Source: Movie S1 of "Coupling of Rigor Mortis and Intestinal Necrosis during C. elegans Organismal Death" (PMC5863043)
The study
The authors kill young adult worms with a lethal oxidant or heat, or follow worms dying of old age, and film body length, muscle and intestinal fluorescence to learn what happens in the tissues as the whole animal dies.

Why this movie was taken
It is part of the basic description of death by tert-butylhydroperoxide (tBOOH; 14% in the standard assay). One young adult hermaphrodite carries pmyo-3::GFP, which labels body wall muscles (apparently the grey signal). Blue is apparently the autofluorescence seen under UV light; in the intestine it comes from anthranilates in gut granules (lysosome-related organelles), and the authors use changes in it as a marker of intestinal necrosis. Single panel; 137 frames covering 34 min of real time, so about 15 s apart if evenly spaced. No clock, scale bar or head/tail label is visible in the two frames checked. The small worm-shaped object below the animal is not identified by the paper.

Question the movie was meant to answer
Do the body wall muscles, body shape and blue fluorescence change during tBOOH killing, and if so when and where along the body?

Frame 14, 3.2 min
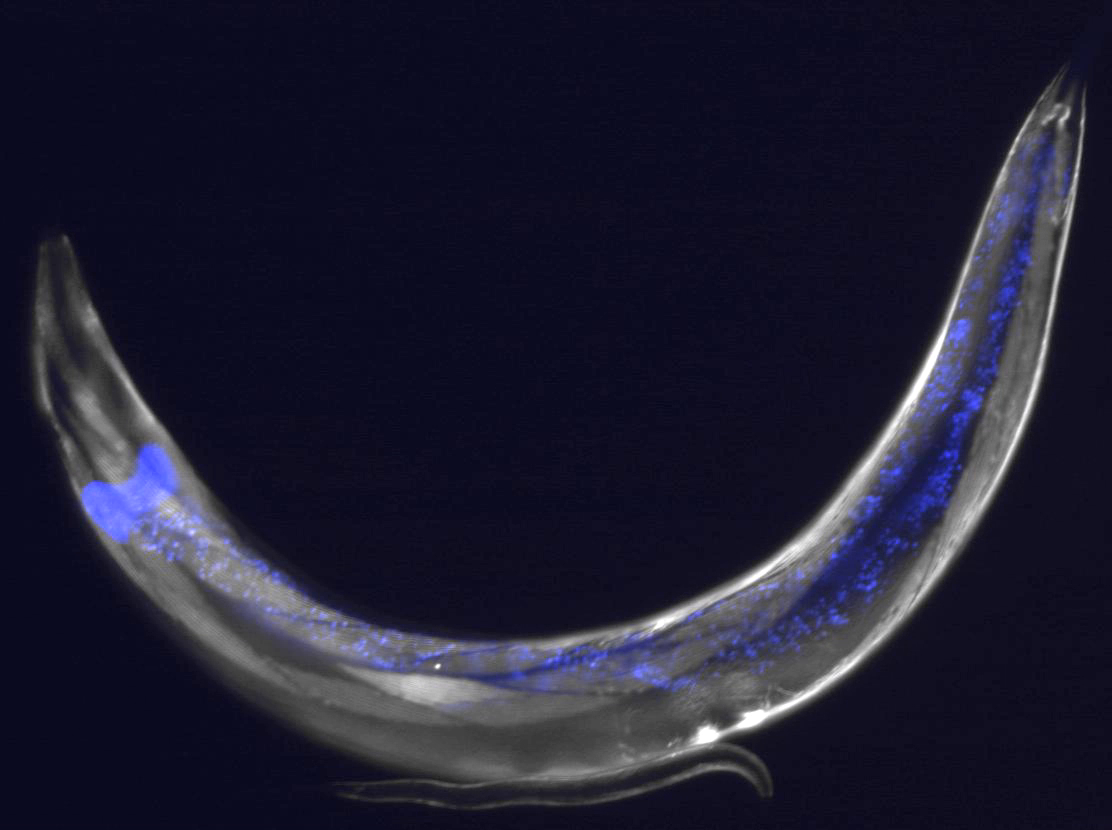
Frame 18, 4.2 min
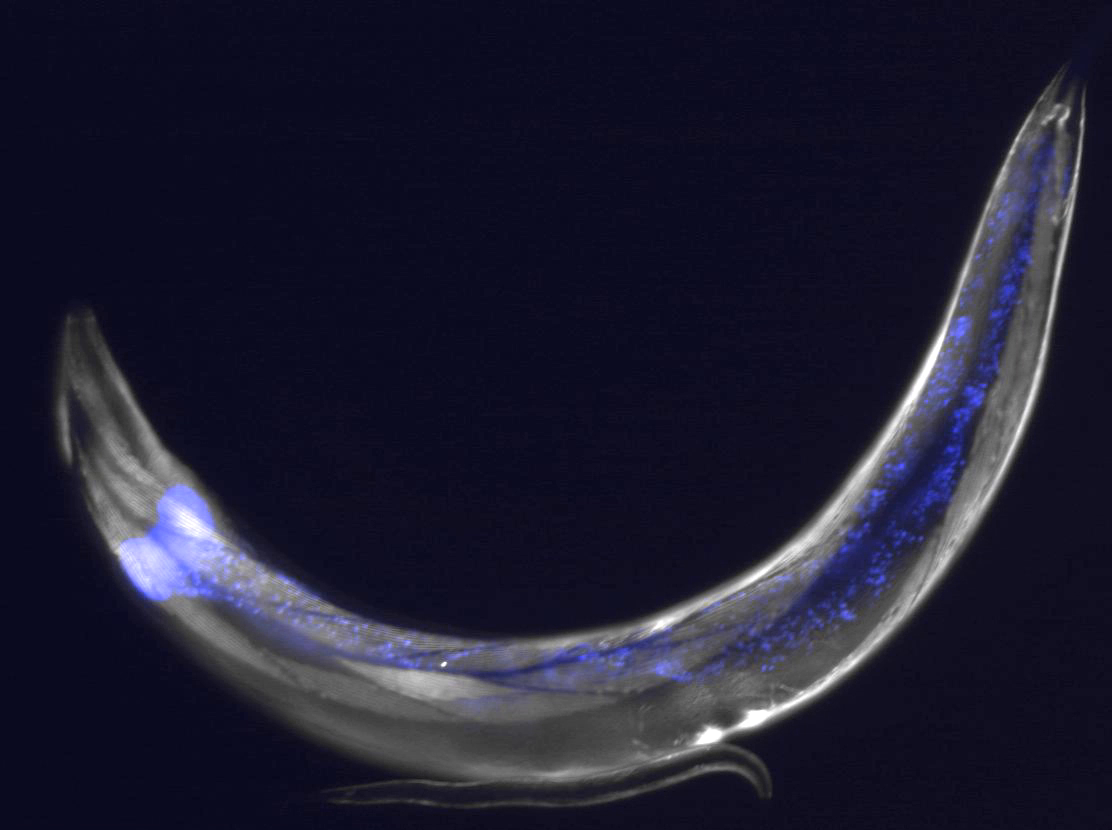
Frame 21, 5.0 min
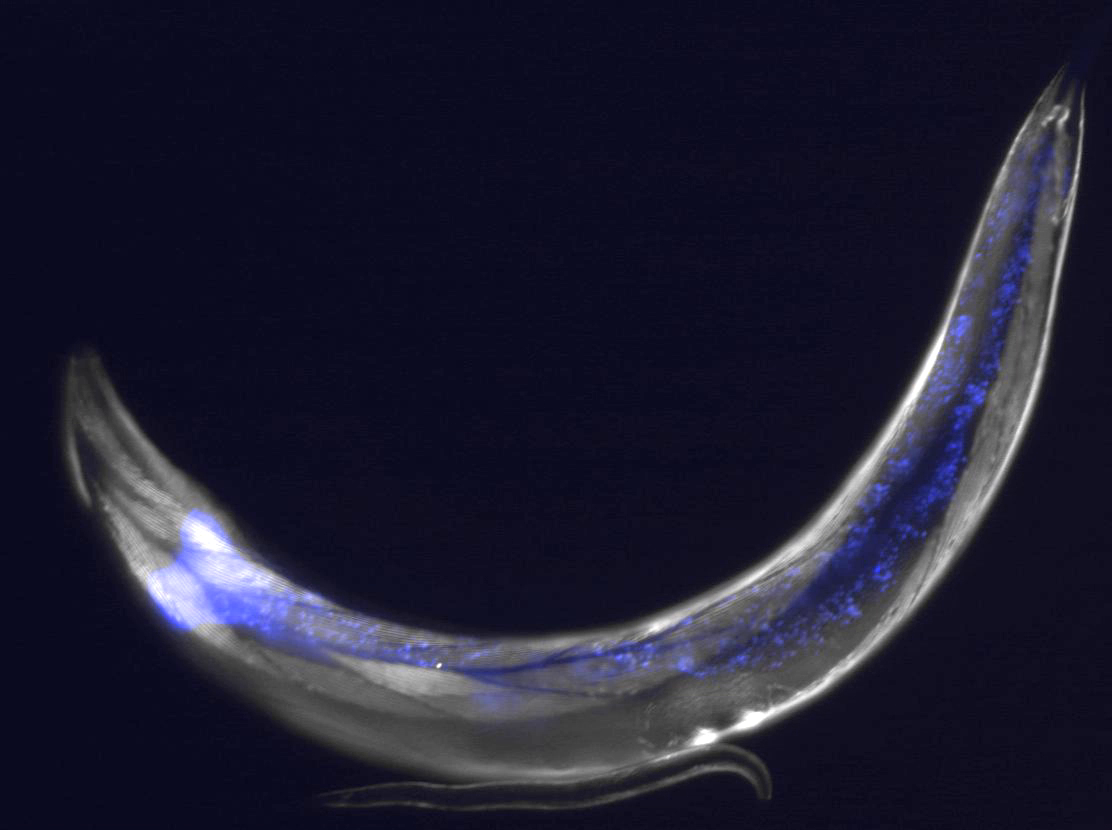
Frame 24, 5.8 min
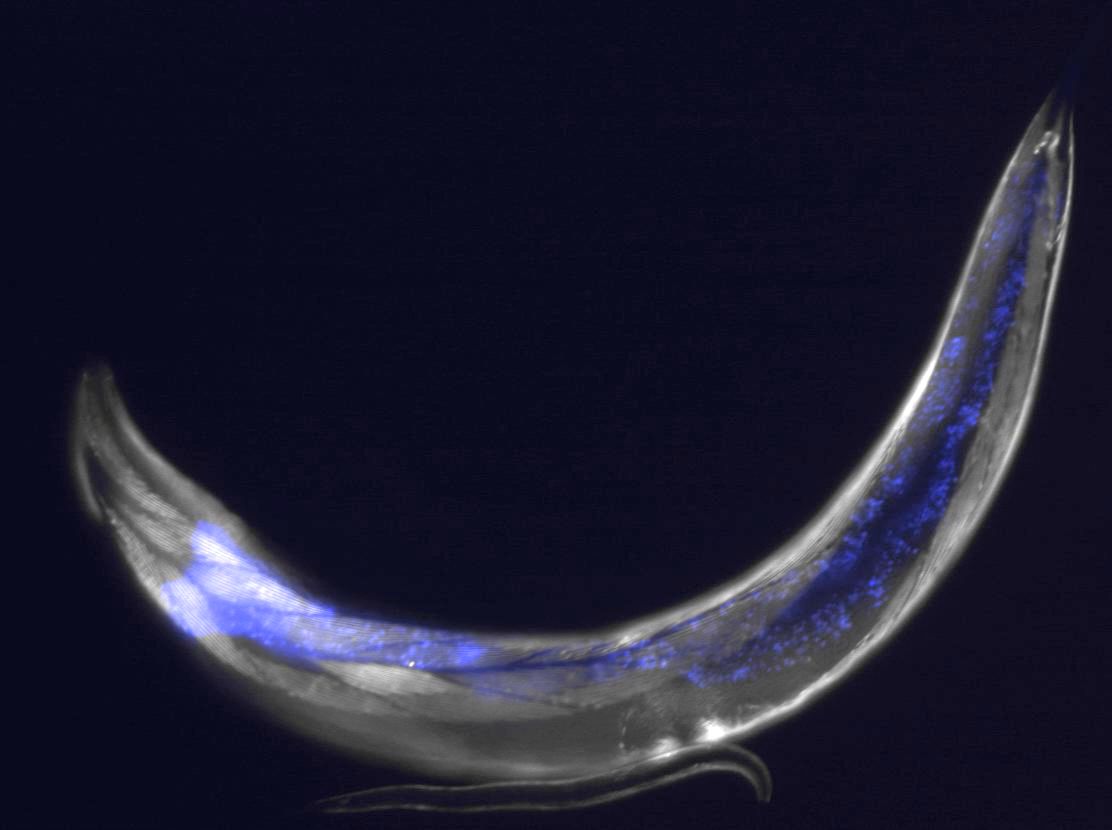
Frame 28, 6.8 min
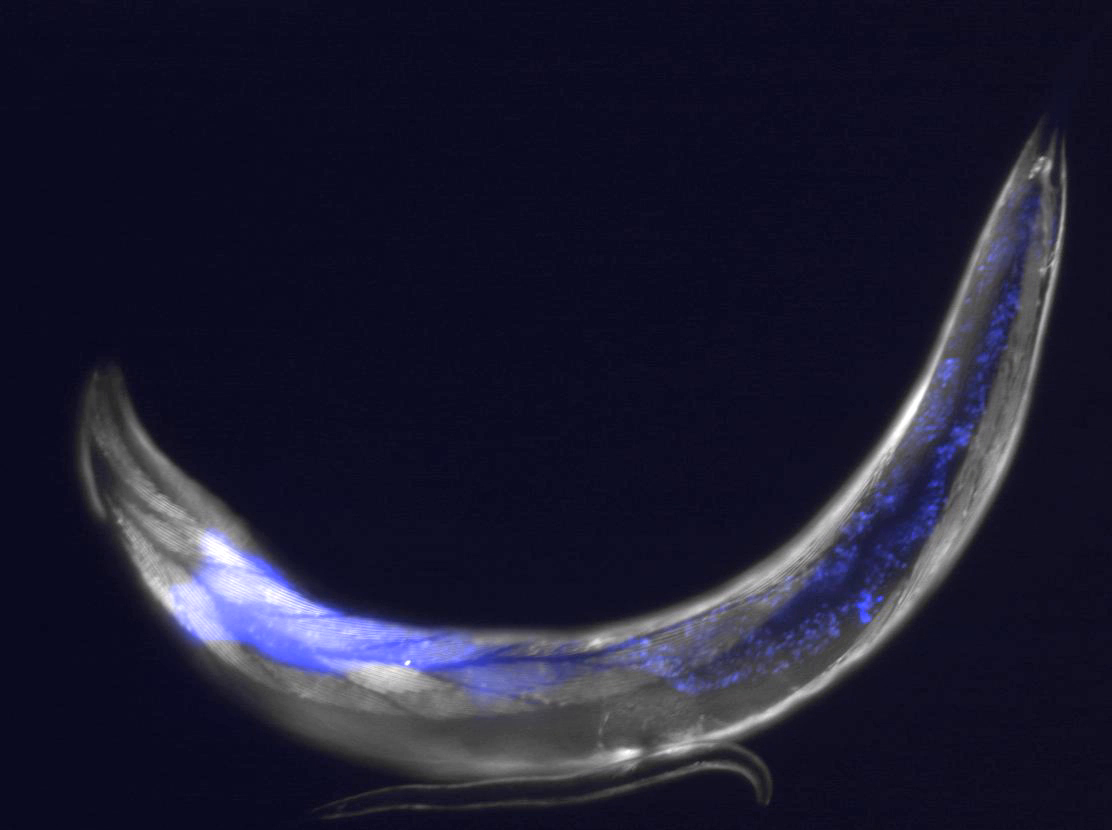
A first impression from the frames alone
Muscle contraction leads intestinal necrosis by a lead that grows from head to tail. Head retraction begins about half a minute or more before the first intestinal ring flares (2.8 to 3.2 min). Behind the vulva, probable active shortening begins at about 7 to 7.5 min, while the granule haze there becomes convincing only after about 11 to 12 min. A single shared front, such as one calcium wave hitting both tissues, would predict a roughly constant lead. A growing lead suggests two processes that travel or mature separately, for example fast muscle-to-muscle or neural spread and a slower gut relay that stalls at the vulval level. The anterior also re-lengthens while the posterior still shortens, so contraction behaves like a moving zone rather than one body-wide clench.

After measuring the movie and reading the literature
Dying worm: gut lags muscle more near tail
In one worm killed by an oxidant, muscle contraction ran less than about a minute ahead of gut death in the front half and roughly three to four minutes ahead behind the vulva; in another movie muscle calcium also tended to lead by more toward the rear, but only mildly and with no abrupt jump, and the paper's own Figure 4D already plots a wider gap in the rear.

First, what went against me. I had read an abrupt mid-body step as the real pattern. After measuring all four worms in the calcium movie, the step and the halt of the gut wave stand in 1 of 5 worms only. Tests of cause, such as gut calcium, innexin mutants or blocked muscle, cannot be run on these movies.

The claim was that muscle contraction leads gut necrosis by a margin that grows from head to tail. I followed muscle texture by optical flow, measured local length, and measured diffuse blue in the same moving coordinates; a reversed tracker agreed at most positions.

In this worm contraction is a moving zone: the front is shortest at about 6 min, the middle at 7.75 and the tail at about 12.75, and the front has begun to re-lengthen before the tail's steep drop. Through the front half, blue follows contraction by about 0.6 min with no increase. Behind the vulva the lag is roughly 3-4 min, because blue halts there from about 7.75 to 11 min; three thresholds keep this. The 7-7.5 min event that looked like active posterior shortening is largely recoil of tissue that had been stretched 8-13%.

In the calcium movie, muscle calcium leads gut fluorescence by about 1 min in front and 1.2-2.1 min farther back in three worms; the fourth is uneven but ends near 2 min. So a wider rear gap repeats mildly, gradually and without a halt. Two of these worms could not be followed to the tail.

The paper plots this: Figure 4D, 15 worms, shows gaps of about 2.5, 2.4 and 4.8 min by eye. Its text reports two coupled waves with muscle first, and Figure 7B draws them. It does not discuss the wider rear gap in the parts I read. Figure S4D gives about 8 min between contraction start and fluorescence start in wild type, much longer than I measure at the head; I cannot explain that.

The nearest earlier paper, Coburn et al. 2013, shows that the gut wave needs INX-16. A slower gut relay in the rear is therefore plausible but untested, and separate regional timing by oxidant entry or ATP loss remains open. A larger gap alone does not prove two independent processes.

Verdict: the wider rear lead is real and already plotted; steady growth fails in this worm but is not excluded elsewhere. What is new is small: one worm with a halt near the vulva and a stretched zone behind it.

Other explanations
1. One shared front with constant lead. For: s 330-780 in this worm; Fig 4D front versus middle; S4 leads vary by only about 1 min. Against: 2-4 min extra behind the vulva in S1 and a doubled posterior gap in Fig 4D. Probability for the whole body 0.15.
2. Early posterior shortening is passive. For: s 850-1000 stretches then recoils; tail creep begins while the head contracts. Against: steep tail shortening at 9.5-11.5 min still precedes blue by 3-4 min; calcium, which cannot be dragged, also leads in the rear. Probability 0.7 for most of the 7-7.5 min event, 0.1 as the whole explanation. No force or muscle-block test is possible here.
3. Blue is detected late in the tail. For: dimmer, slower rise above s 1300. Against: s 970-1050 reaches the brightest blue yet is late by 2.8-4.8 min. Probability 0.15.
4. Separate regional timing from oxidant entry or ATP loss, with no relay. For: regional muscle ATP decline (Fig 5B), where the posterior does not simply follow the mid-body. Against: ordered gut fronts in 5 of 5 worms. Not excluded, 0.35; not exclusive with the best explanation.

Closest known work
PMC5863043 (opened, source): same waves and order, with regional timing in Fig 4D; differs in using calcium and three regions, and does not discuss the wider rear gap. PMC3720247, Coburn et al. 2013 (opened by passages): gut calcium and blue wave needing INX-16, sometimes a second mid-body focus; I saw no muscle contraction timing in the passages read. PMC3735983 (not opened, seen in search only). Four searches found no other paper on a position-dependent muscle-to-gut lead. Left as new: only continuous local strain in one worm, showing a step and a stretched zone.

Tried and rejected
Steady growth of the lead: rejected for the Movie S1 worm (flat over s 330-780), but NOT rejected in general, since 3 of 4 Movie S4 worms show a mild gradual rise. Step at the vulva as a general rule: rejected, 0 of 4 in Movie S4. Constant lead in the S1 worm: rejected behind the vulva. Tracker drift and threshold choice: rejected as causes. Set aside: 20%-of-drop onsets in the tail (lags 7-8 min, slow creep that may be passive); lags at s below 300 (pharynx and first gut cells, including negative values of about -1.1 to -1.2 min); s 1080-1230 half-time lags (6-7 min, no sharp front); Movie S4 positions where a path enters another worm (right1 beyond s 214, bottom beyond s 262) and right2 s 166-214 (unmoving green structure).

